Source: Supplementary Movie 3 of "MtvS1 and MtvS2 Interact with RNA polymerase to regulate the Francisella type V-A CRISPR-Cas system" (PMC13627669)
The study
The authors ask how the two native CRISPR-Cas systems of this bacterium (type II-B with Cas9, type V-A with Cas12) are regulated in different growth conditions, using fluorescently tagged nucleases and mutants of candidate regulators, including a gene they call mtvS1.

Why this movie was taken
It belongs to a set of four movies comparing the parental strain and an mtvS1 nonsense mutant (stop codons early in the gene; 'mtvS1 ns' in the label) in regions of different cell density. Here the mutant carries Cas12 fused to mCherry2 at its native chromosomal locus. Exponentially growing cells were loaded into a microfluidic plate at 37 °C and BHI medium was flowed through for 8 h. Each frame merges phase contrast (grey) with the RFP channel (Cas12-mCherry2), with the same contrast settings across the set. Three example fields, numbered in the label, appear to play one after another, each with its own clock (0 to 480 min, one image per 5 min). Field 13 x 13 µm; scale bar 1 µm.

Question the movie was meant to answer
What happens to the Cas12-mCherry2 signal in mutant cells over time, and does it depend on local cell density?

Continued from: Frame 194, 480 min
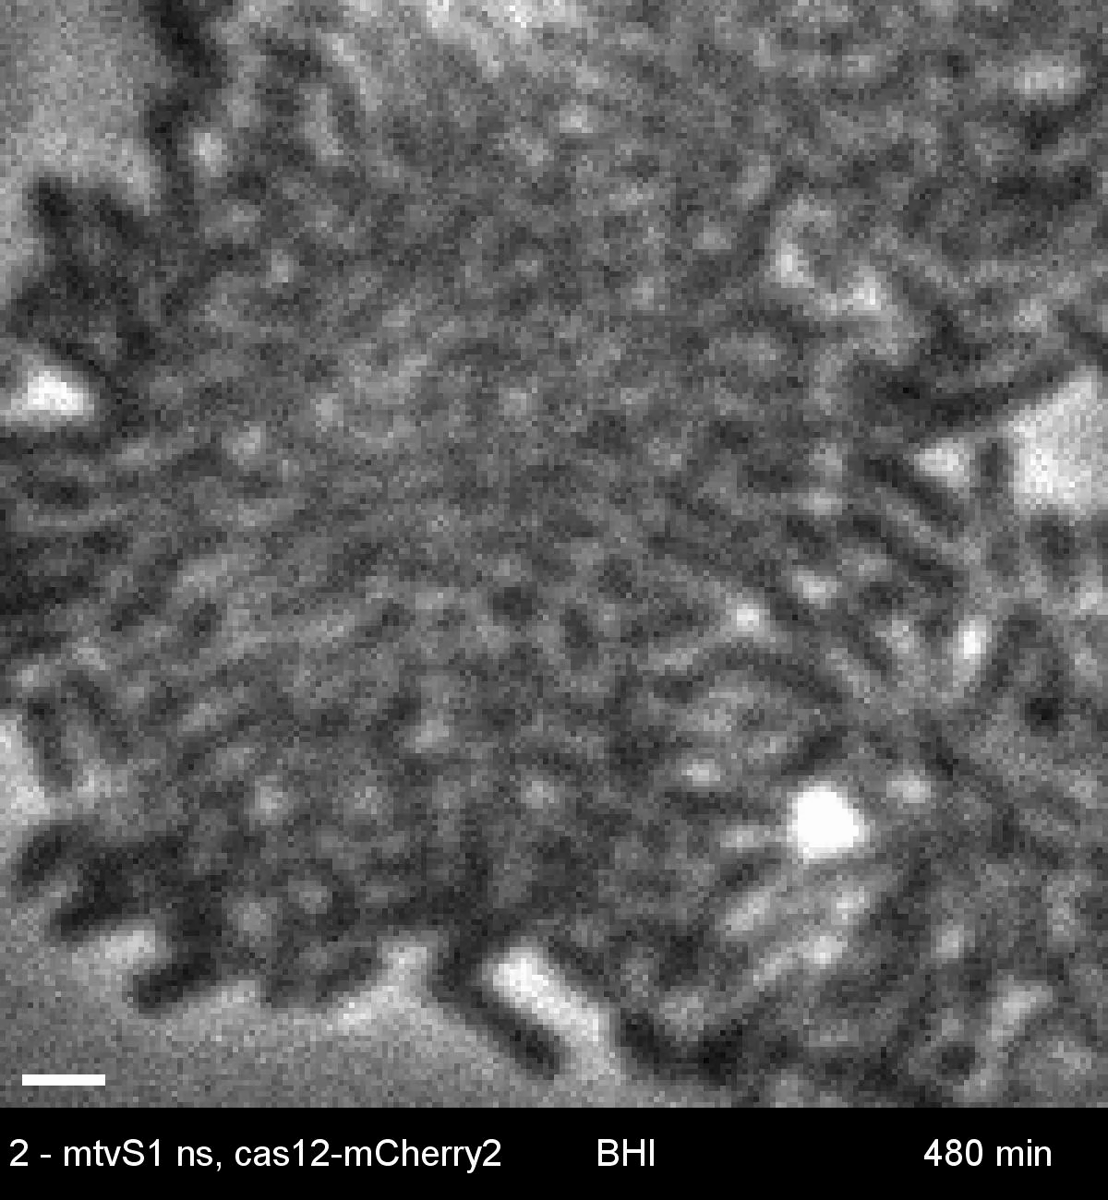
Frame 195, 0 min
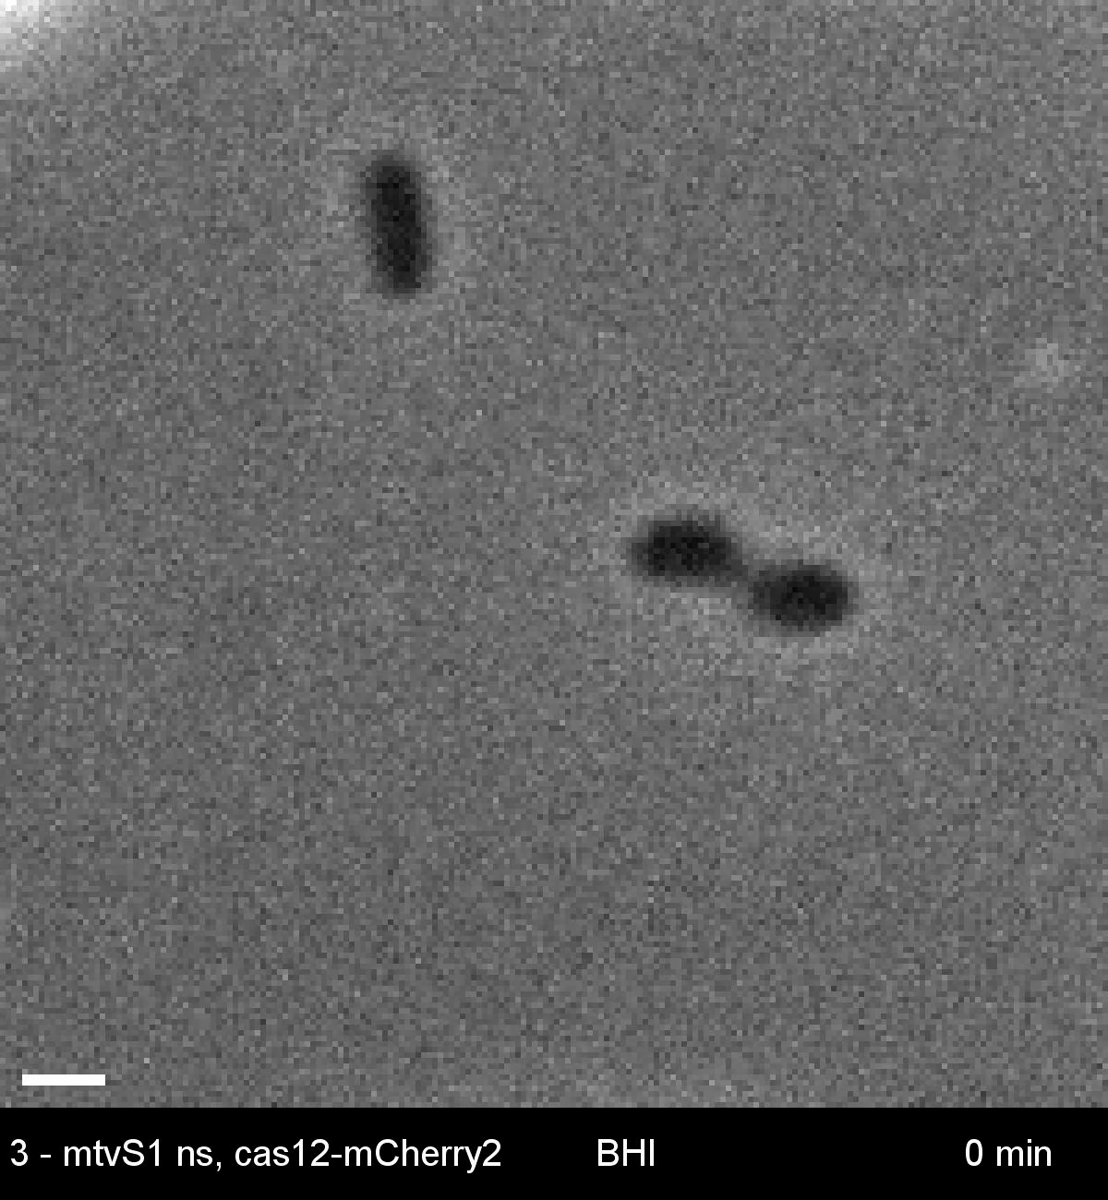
This third field starts its own run, so the *F. novicida* mutant is back at low density and the crowded colony did not disperse. A straight, single rod of about 1.8 µm lies roughly 4 µm from a dumbbell of two bodies, each about 1.4 µm, still joined by a thin bridge. The bodies are nearly equal, and their combined length of about 2.9 µm is close to the division length seen in the second field, so they are probably sisters in the last stage of separation. They lie slightly offset, which suggests that the remaining polar link already lets them shift, although one frame cannot show movement. The rod has no visible constriction and is probably earlier in its cycle, as expected in an unsynchronised exponential culture.

All cells lack detectable Cas12-mCherry2, so low starting Cas12 now repeats in three fields. Two lineages could meet here, as in the first run, and test crowding again.

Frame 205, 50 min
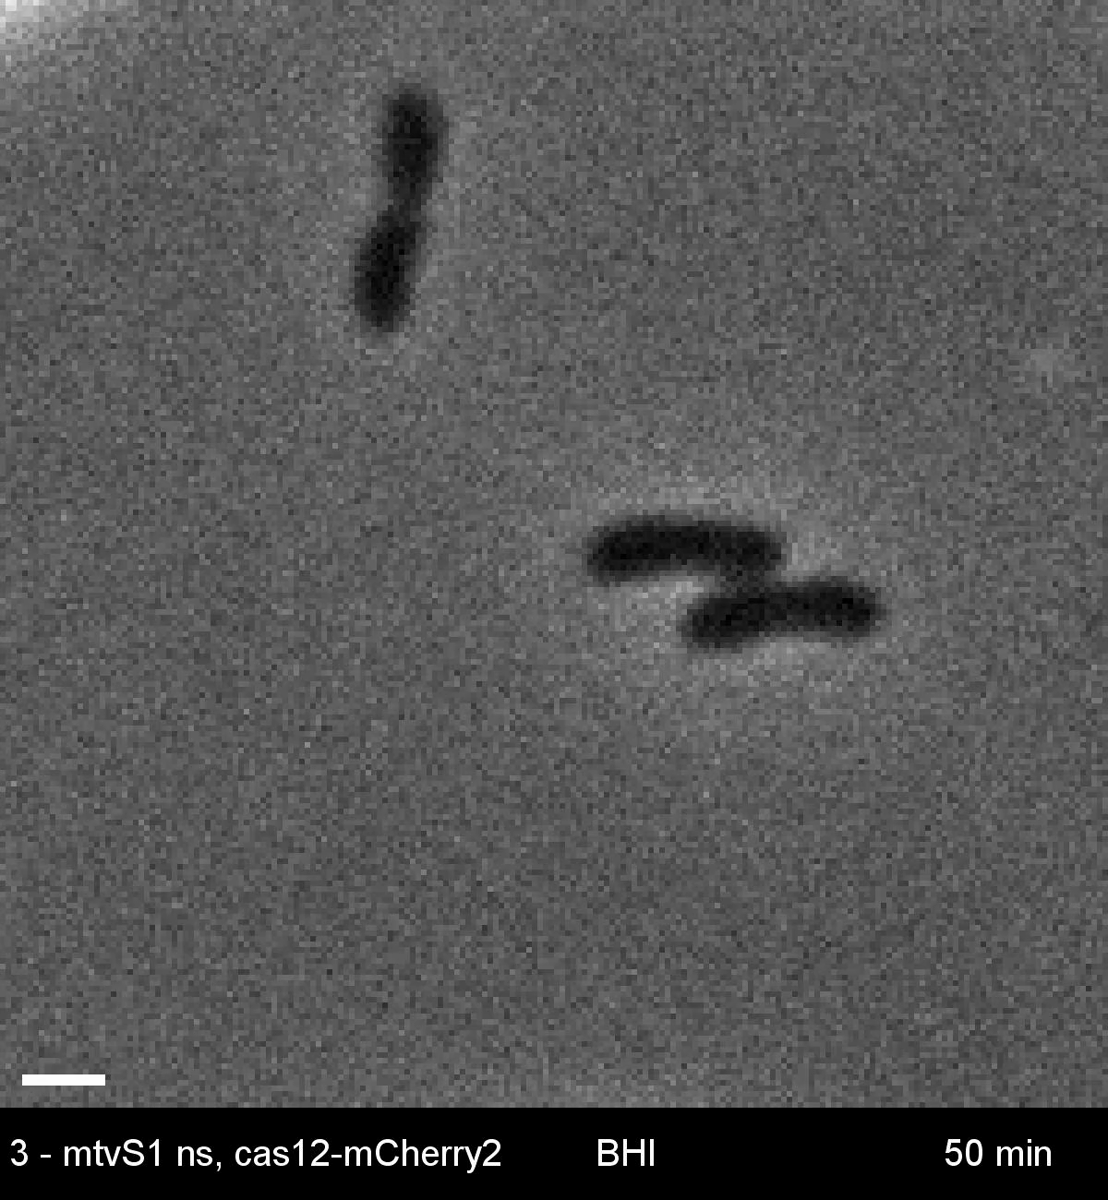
All three mutant cells are growing at a similar pace, but only the single rod has reached division. It lengthens from about 1.7 to 2.9 µm, shows no waist at 35 min, kinks by 40 min, and now has a deep mid-length constriction, so septation begins late, near division length. The two bodies of the dumbbell each grow from about 1.4 to 2.4 µm without splitting, which fits newborn sisters roughly an hour from their own division.

The sisters repeat the second field's sliding. Their inner poles slip past each other from about 15–25 min, and one sister arcs at 25–35 min, then mostly straightens by 50 min. Growth probably pushed its inner end against a lingering polar link or contact that later yielded. Their outer poles separated by only about 0.8 µm, so most of the elongation went into side-by-side overlap, possibly because surface adhesion resists spreading.

Cas12-mCherry2 remains undetectable, still at low density.

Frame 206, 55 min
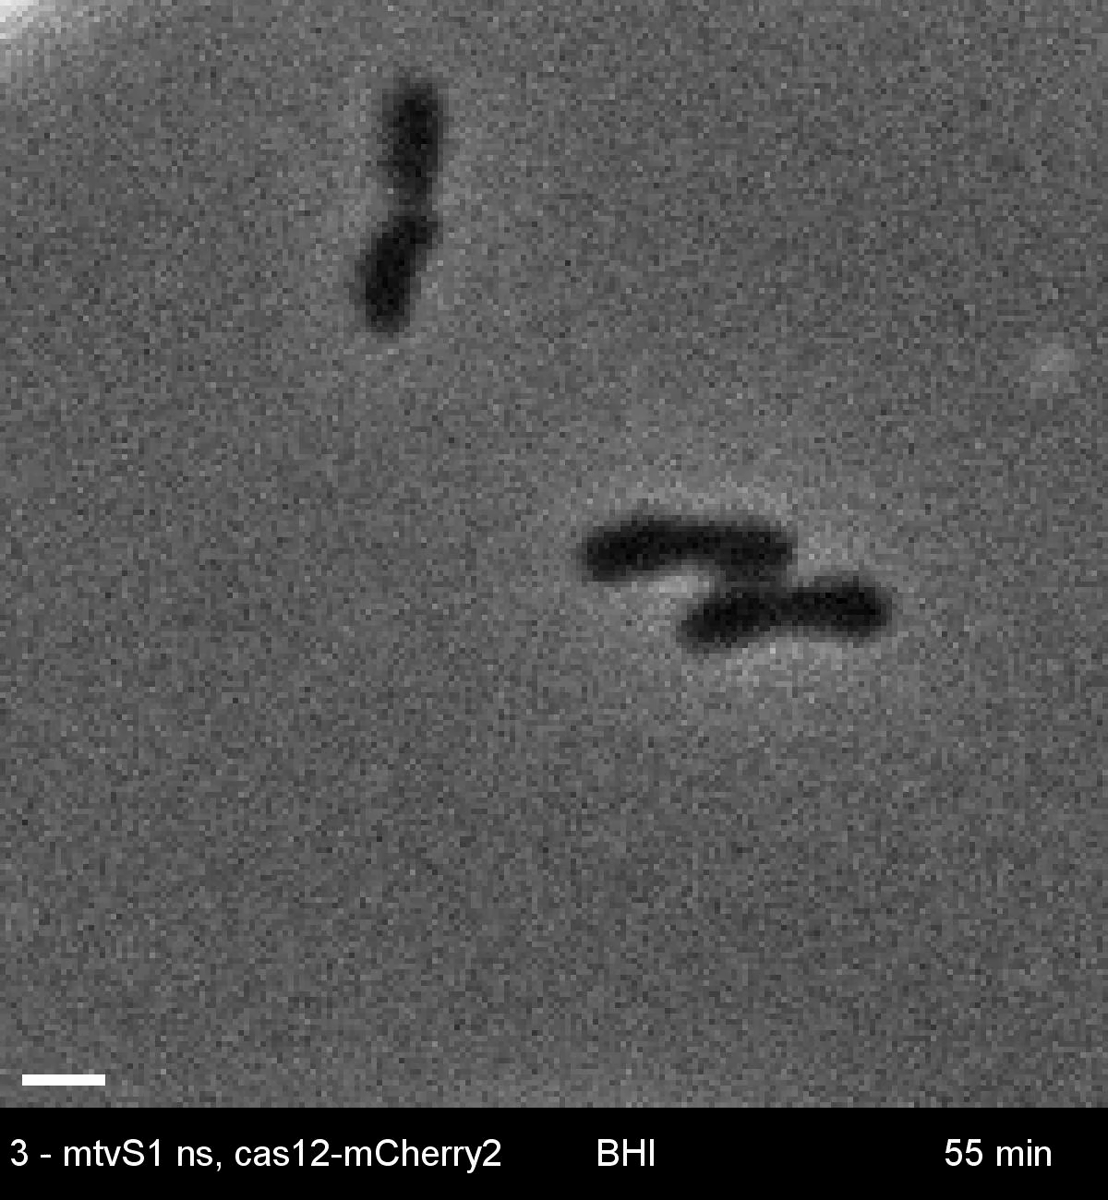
The single rod's daughters are now coming apart as bodies while still held at their poles. Over these five minutes its deep constriction becomes a faint junction, and the far daughter's inner pole juts sideways instead of lining up with its sister. Overall length stays near 2.9 µm, so this is late septation and a small pivot on the last envelope link, the same slow separation seen in the other fields. Whether the cytoplasms are already sealed off cannot be seen.

The two sisters keep elongating, each from about 2.4 to 2.5 µm, which is near the measurement limit but fits a cycle of about an hour. They remain side by side around their inner halves. The sister farther from the dividing pair looks slightly narrower and kinked at mid-length, possibly an early division site, although its neighbour's contact there blurs the outline.

Cas12-mCherry2 remains undetectable, and density is still low.

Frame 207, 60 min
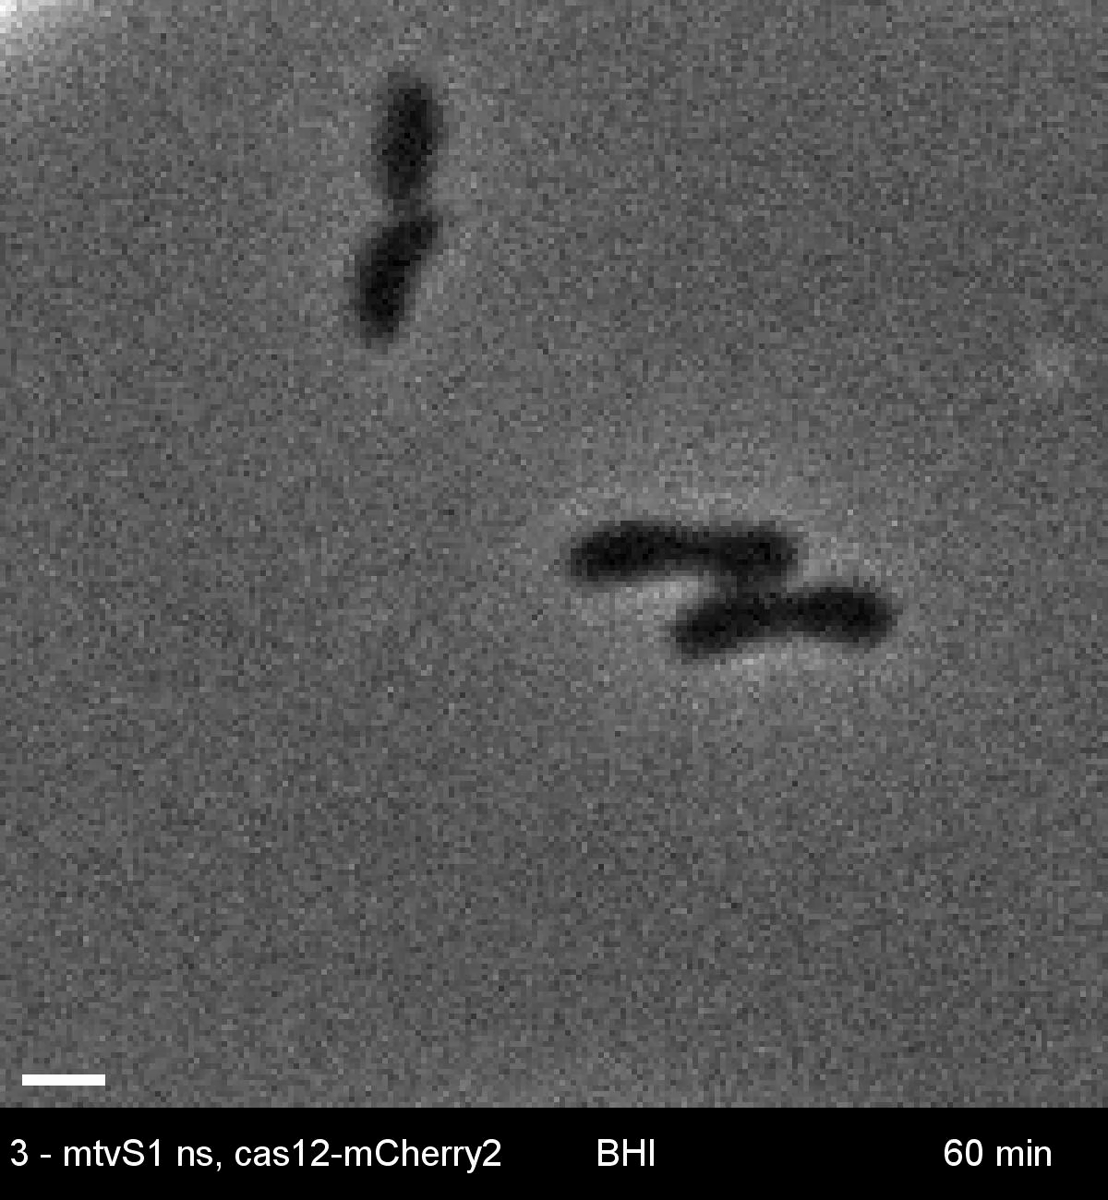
All three lineages are now in or near division. The two side-by-side sisters, born from the initial dumbbell, lengthen to roughly 2.7 µm, and both narrow near mid-length. The one nearer the dividing pair shows a new, shallow waist. In the other, the kink suspected at 55 min persists and looks narrower, which strengthens its reading as an early division site. Septation starting in both at similar length and time would fit siblings of similar size, about an hour after their own separation. Probably a septal ring is drawing the envelope inward, but neither cell is close to splitting yet.

The single rod's daughters separate further: the junction is fainter and the pair spans about 3.2 µm, probably from both growth and slight parting. The inner pole of the daughter nearer the sisters stays offset beside the remaining link, so the pivot has held rather than opened into a V.

Cas12-mCherry2 remains undetectable in all cells, still at low density.

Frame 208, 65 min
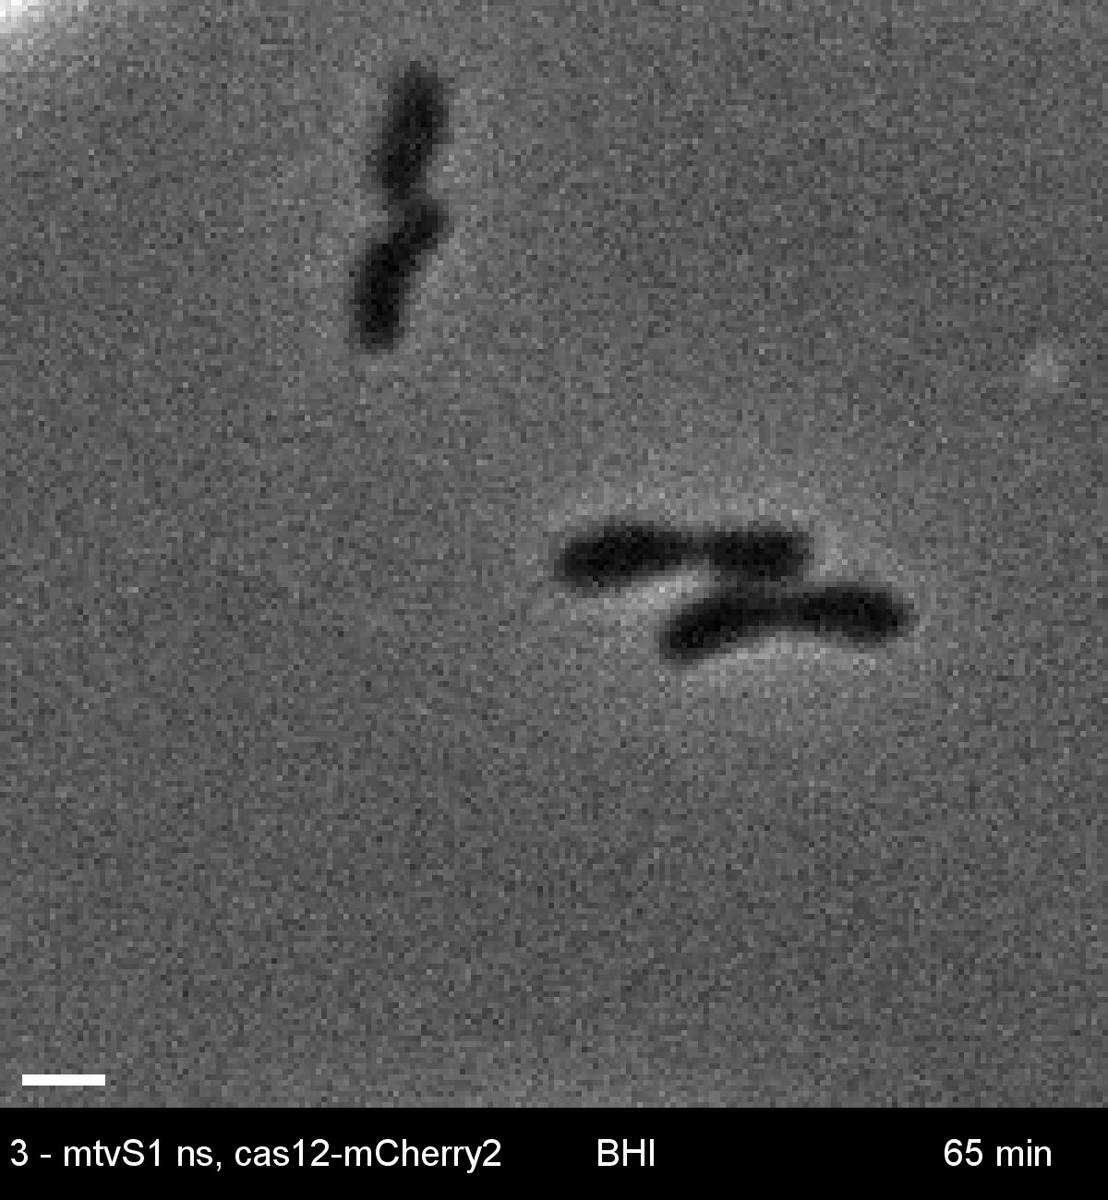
Septation in the sister nearer the dividing pair has sped ahead: its shallow waist of 60 min is now a narrow, paler bridge, so "not close to splitting" was too cautious for this cell. The other sister kinked first but has the shallower waist. It now bends at mid-length, perhaps because its septal zone is yielding or because contact with its neighbour deflects it. Both reach about 2.9–3.0 µm, slightly more than the hourly cycle predicts, but within measurement error.

The former single rod's daughters are starting to slide past each other. Their inner poles now point to opposite sides, and the daughter nearer the sisters is bent along its length. This resembles the earlier slipping of the dumbbell's sisters, and probably comes from growth pushing against a lingering polar link, though a V could still form.

Cas12-mCherry2 remains undetectable in all these bodies, still at low density, so division itself brings no visible rise.

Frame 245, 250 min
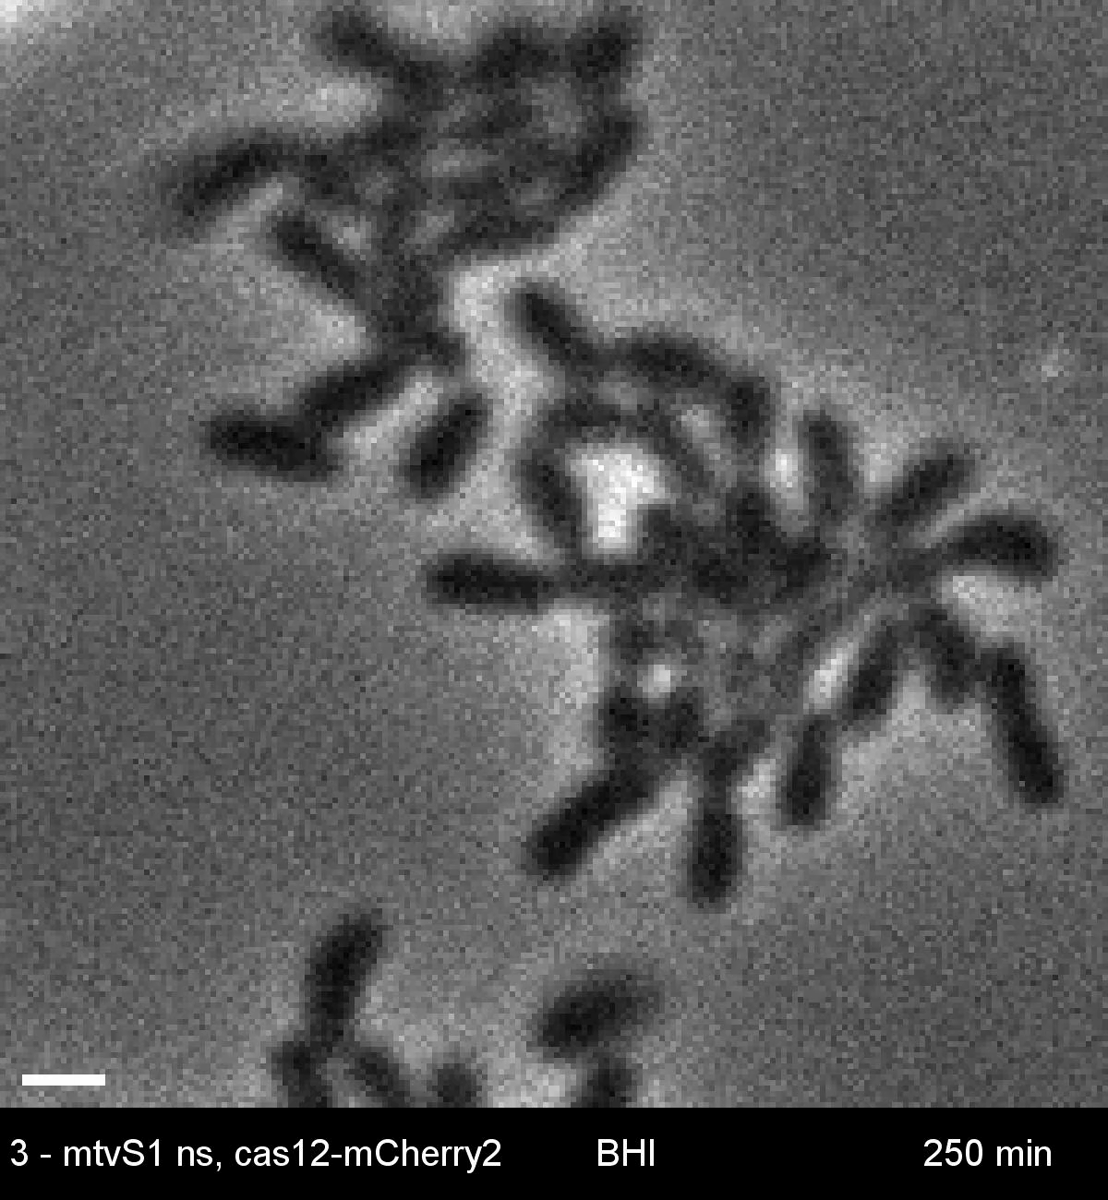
The mutant lineages are still doubling about once an hour, from six bodies at 65 min to very roughly 45 cells. Cas12-mCherry2 stays undetectable in both the crowded middle and the exposed rims. As before, crowding is only moderate: channels of medium persist, and the bright enclosed pocket is medium too.

Lingering pole contacts probably set the architecture. The single rod's daughters slid partly past each other by 95 min. The bend in the daughter nearer the sisters then became the hinge of its own V by about 125–135 min, so it was probably an approaching division site. The dumbbell's descendants form a star by about 145 min, with inner ends gathered at the centre and outer ends free to lengthen. Toward the other lineage, one arm tilts out of focus at 160–175 min and its cells then settle back into the plane by 190 min. Rods there fold round a pocket by 220 min and largely enclose it by 250 min. Outward pointing has persisted for about 100 min so far.

The lineages now nearly meet, and a third, entering from outside since about 125 min, is approaching.

